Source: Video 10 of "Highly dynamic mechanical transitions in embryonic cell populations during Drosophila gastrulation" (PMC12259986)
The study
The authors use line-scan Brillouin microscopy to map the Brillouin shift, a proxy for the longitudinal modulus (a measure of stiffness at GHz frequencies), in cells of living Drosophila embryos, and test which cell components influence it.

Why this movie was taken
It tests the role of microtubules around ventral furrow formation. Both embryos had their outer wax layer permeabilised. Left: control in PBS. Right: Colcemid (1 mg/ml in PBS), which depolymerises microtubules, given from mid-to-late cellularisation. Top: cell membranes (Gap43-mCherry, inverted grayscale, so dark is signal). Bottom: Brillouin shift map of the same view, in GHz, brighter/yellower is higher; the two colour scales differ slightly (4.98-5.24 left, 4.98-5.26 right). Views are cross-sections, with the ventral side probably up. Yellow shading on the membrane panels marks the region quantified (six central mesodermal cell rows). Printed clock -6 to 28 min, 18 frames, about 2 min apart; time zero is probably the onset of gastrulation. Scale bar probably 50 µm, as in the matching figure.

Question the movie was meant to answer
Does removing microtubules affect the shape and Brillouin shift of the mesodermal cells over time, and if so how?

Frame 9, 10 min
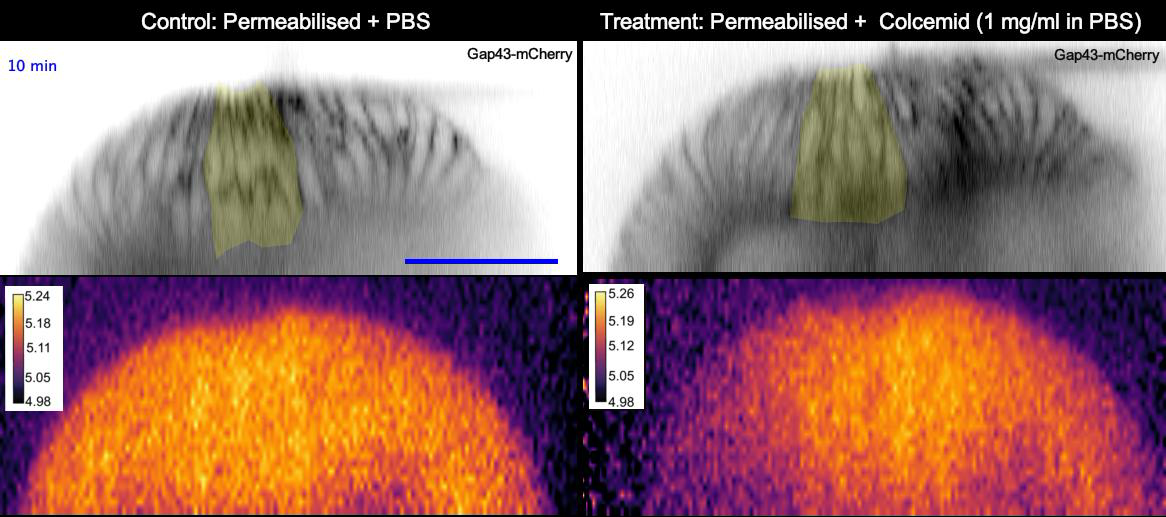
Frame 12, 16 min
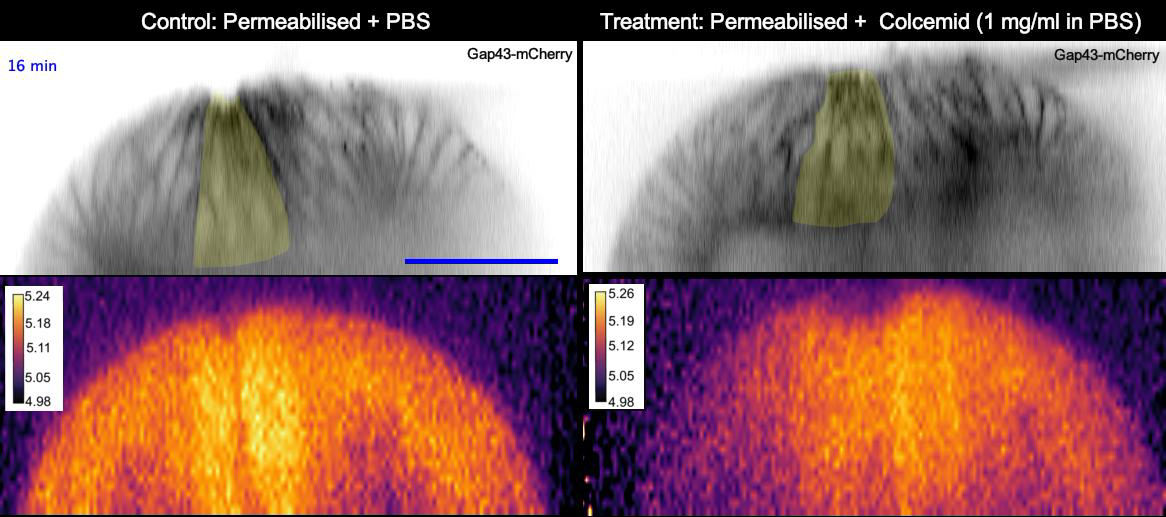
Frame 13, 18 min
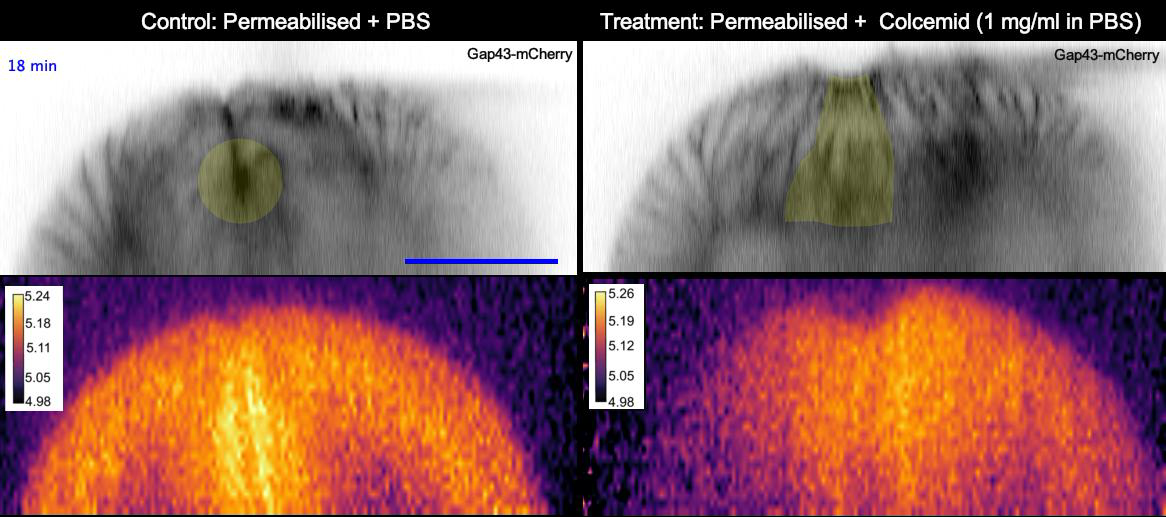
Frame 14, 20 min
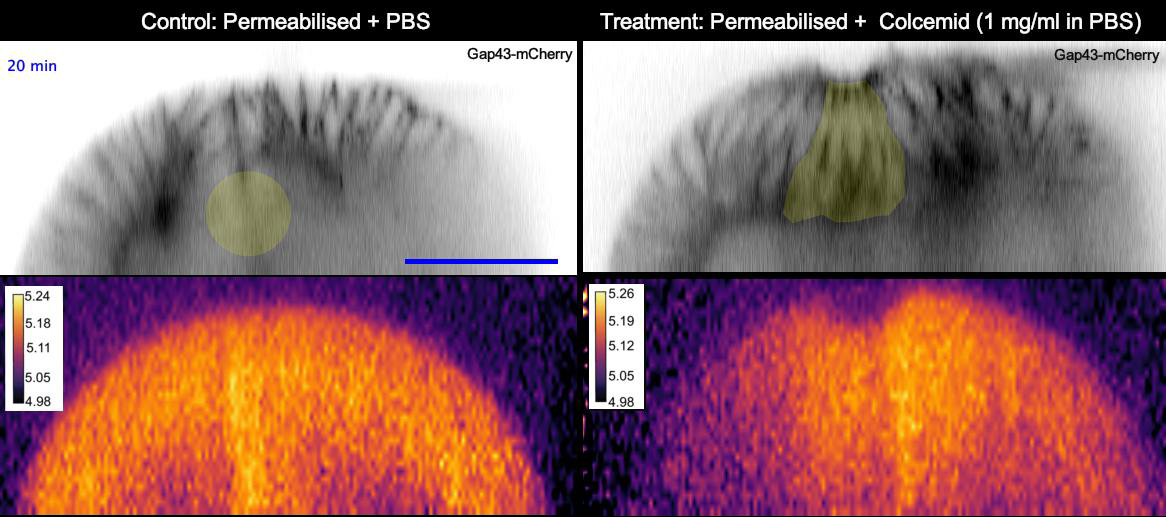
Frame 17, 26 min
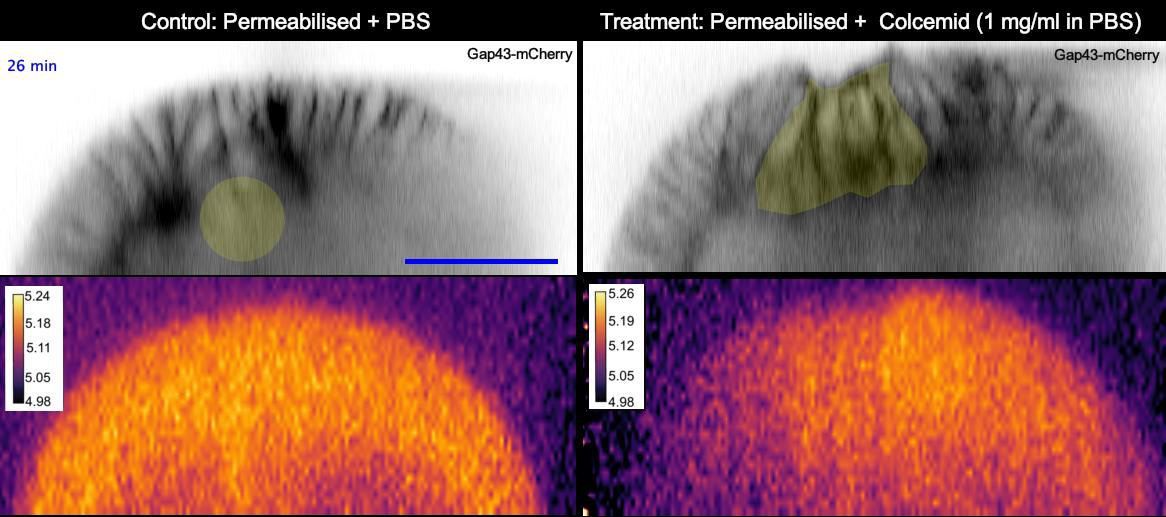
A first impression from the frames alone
The control shift jumps before the cells shorten, then disappears within minutes of internalisation. Seen: the shift jumps between 14 and 16 min in two columns beside the furrow. At that point most apical narrowing is done, but the cells are still tall and the dip is only a few micrometres deep. The shift stays at maximum through the abrupt internalisation by 18 min, shrinks to one band at 20 min and is largely faded at 22 min. Inference: because the rise leads shortening, cell shortening or final compaction cannot have started it. A short-lived state, such as reorganised microtubules, crowded cytoplasm or a loaded lateral cortex, could exist just before the fast fold. Cleft optics alone seems insufficient, since the deeper open cup in the Colcemid embryo gave no equally strong rise. The 2 min sampling limits the ordering.

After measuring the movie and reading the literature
Stiffness signal peaks as tissue folds inward
In a normal fly embryo an optical signal used as a proxy for stiffness rises slowly, jumps just before the middle cells sink inward and is gone within about four minutes; the paper already plots this, and in the two embryos measured about 70% of the rise came before the sinking, with the peak during it.

Limits first. Cell height cannot be followed in this embryo after 16 min, refraction cannot be corrected, and no cause was tested.

As the ventral furrow folds, mesodermal cells narrow at their outer ends and grow taller, then shorten and sink. The first reader saw the Brillouin shift jump beside the furrow just before the fast sinking, then vanish, and argued that the rise leads shortening.

The jump is real in the 1 control embryo shown. Area above 5.20 GHz goes from 32 µm2 at 14 min to 444 at 16 and 471 at 18, then 1 at 20. Inside the authors' mask the shift is +11 MHz by 8 min, level to 14, then +22 at 16 and +32 at 18, though the region changes to a circle at 18. Lateral tissue does not follow. At 16 min the mask is still about 57 µm tall and the dip is under 5 µm.

On order, the first reader is right about onset and too strong about the rest. In 2 of 2 embryos with a measurable absolute rise, about 70% of it precedes the inward drop. In Video 3 the high-shift area is 195 µm2 at 14.8 min, before the apex drops, and peaks at 276 at 16.9 min, as it drops. Shortening is thus unlikely to start the rise, but may add to its peak. Video 3 rises gradually, and its wider mask mean is flat from 12.7 to 16.9 min, so the abrupt step is not universal.

Repeats are mostly visual: paired columns appear in 4 of 5 movies opened and not evidently in the twist homozygote. My measurement found no absolute rise in Videos 4 and 8; in Video 8 only contrast with falling lateral tissue peaks during internalisation.

The paper already has most of this. It says the shift peaks at the start of invagination and falls as invagination completes. Supplementary Fig. 3b plots 5 controls, 3 with a clear ramp then step, beside 5 Colcemid traces without one. The nearest earlier paper, PMC10172129, reported a 10-20 MHz transient over this period. Neither, in the passages read, orders it against cell shortening.

The cause stays open. Aligned microtubules fit, but the authors concede that Colcemid may act by altering the fold. Columns along the optical axis under the groove suggest an optical share; the deeper Colcemid cup argues only weakly against it. I score it low: real, largely published, with a small remaining point about order.

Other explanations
1. Microtubule alignment along the optical axis as main cause: about 40%. For: Colcemid lowers the maximum (16.4 vs 25.9 MHz, N=5 each) and alignment is highest at about 12 min. Against: Colcemid also alters the fold; the authors cannot separate the two. The early ramp rises similarly with Colcemid.
2. Furrow geometry or optics as a main contributor: about 30%. For: columns and dark midline run along the optical axis to the image bottom and follow the groove; a reviewer raised fold shape. Against: in 1 Colcemid embryo the cup is deeper (10.2 vs at most 4.3 µm) with at most 9 µm2 above 5.21 GHz, vs 202 in control. This is weak: a wide cup and a narrow cleft differ, and at the lower cut of 5.19 GHz the Colcemid embryo does rise, from 131 to 614 µm2.
3. Crowding by lateral compression: about 25%. Timing fits; no density map; the authors judge a local protein rise unlikely.
4. Shortening or final compaction starts the rise: about 5%. The rise begins in lengthening cells in 2 of 2 embryos measured.
5. Calibration drift or display scaling: under 3%.
None of 1-3 was tested here; they can coexist.

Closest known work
PMC12259986 (source; opened): same transient, timing at invagination start, Colcemid and twist dependence. Left over: the explicit order with cell height.
PMC10172129 (Bevilacqua 2023; passages opened), the nearest earlier paper: mesodermal shift rises transiently by 10-20 MHz from apical constriction until invagination is completed, at about 2-min sampling (n=3). It has no Colcemid test in the passages read and no ramp-then-step account.
PMC8896829 (optogenetic Rho1 inhibition; passages opened): lengthening then shortening, with a rapid inward movement at the switch near 9 min and a transition after which myosin is dispensable. No Brillouin data.
What is left as new is small: about 70% of the rise precedes the fast fold in 2 of 2 embryos.

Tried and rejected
Drift, clipping and display scaling as cause: rejected. Shortening from the yellow mask in the main movie: not possible after 16 min. Video 4 measured: no rise (95th percentile 5.211 at -6 min, 5.210 at 20 min), although columns are visible at 18-24 min; central-block median and 95th percentile are dominated by other signal. Video 8 measured: no absolute rise, only contrast. Mask height in Video 3 as cell height after 15 min: rejected, it includes the cleft; membrane apex used instead, and that detector failed before 6.4 min and at 25.4 min. Video 12 judged by eye only.

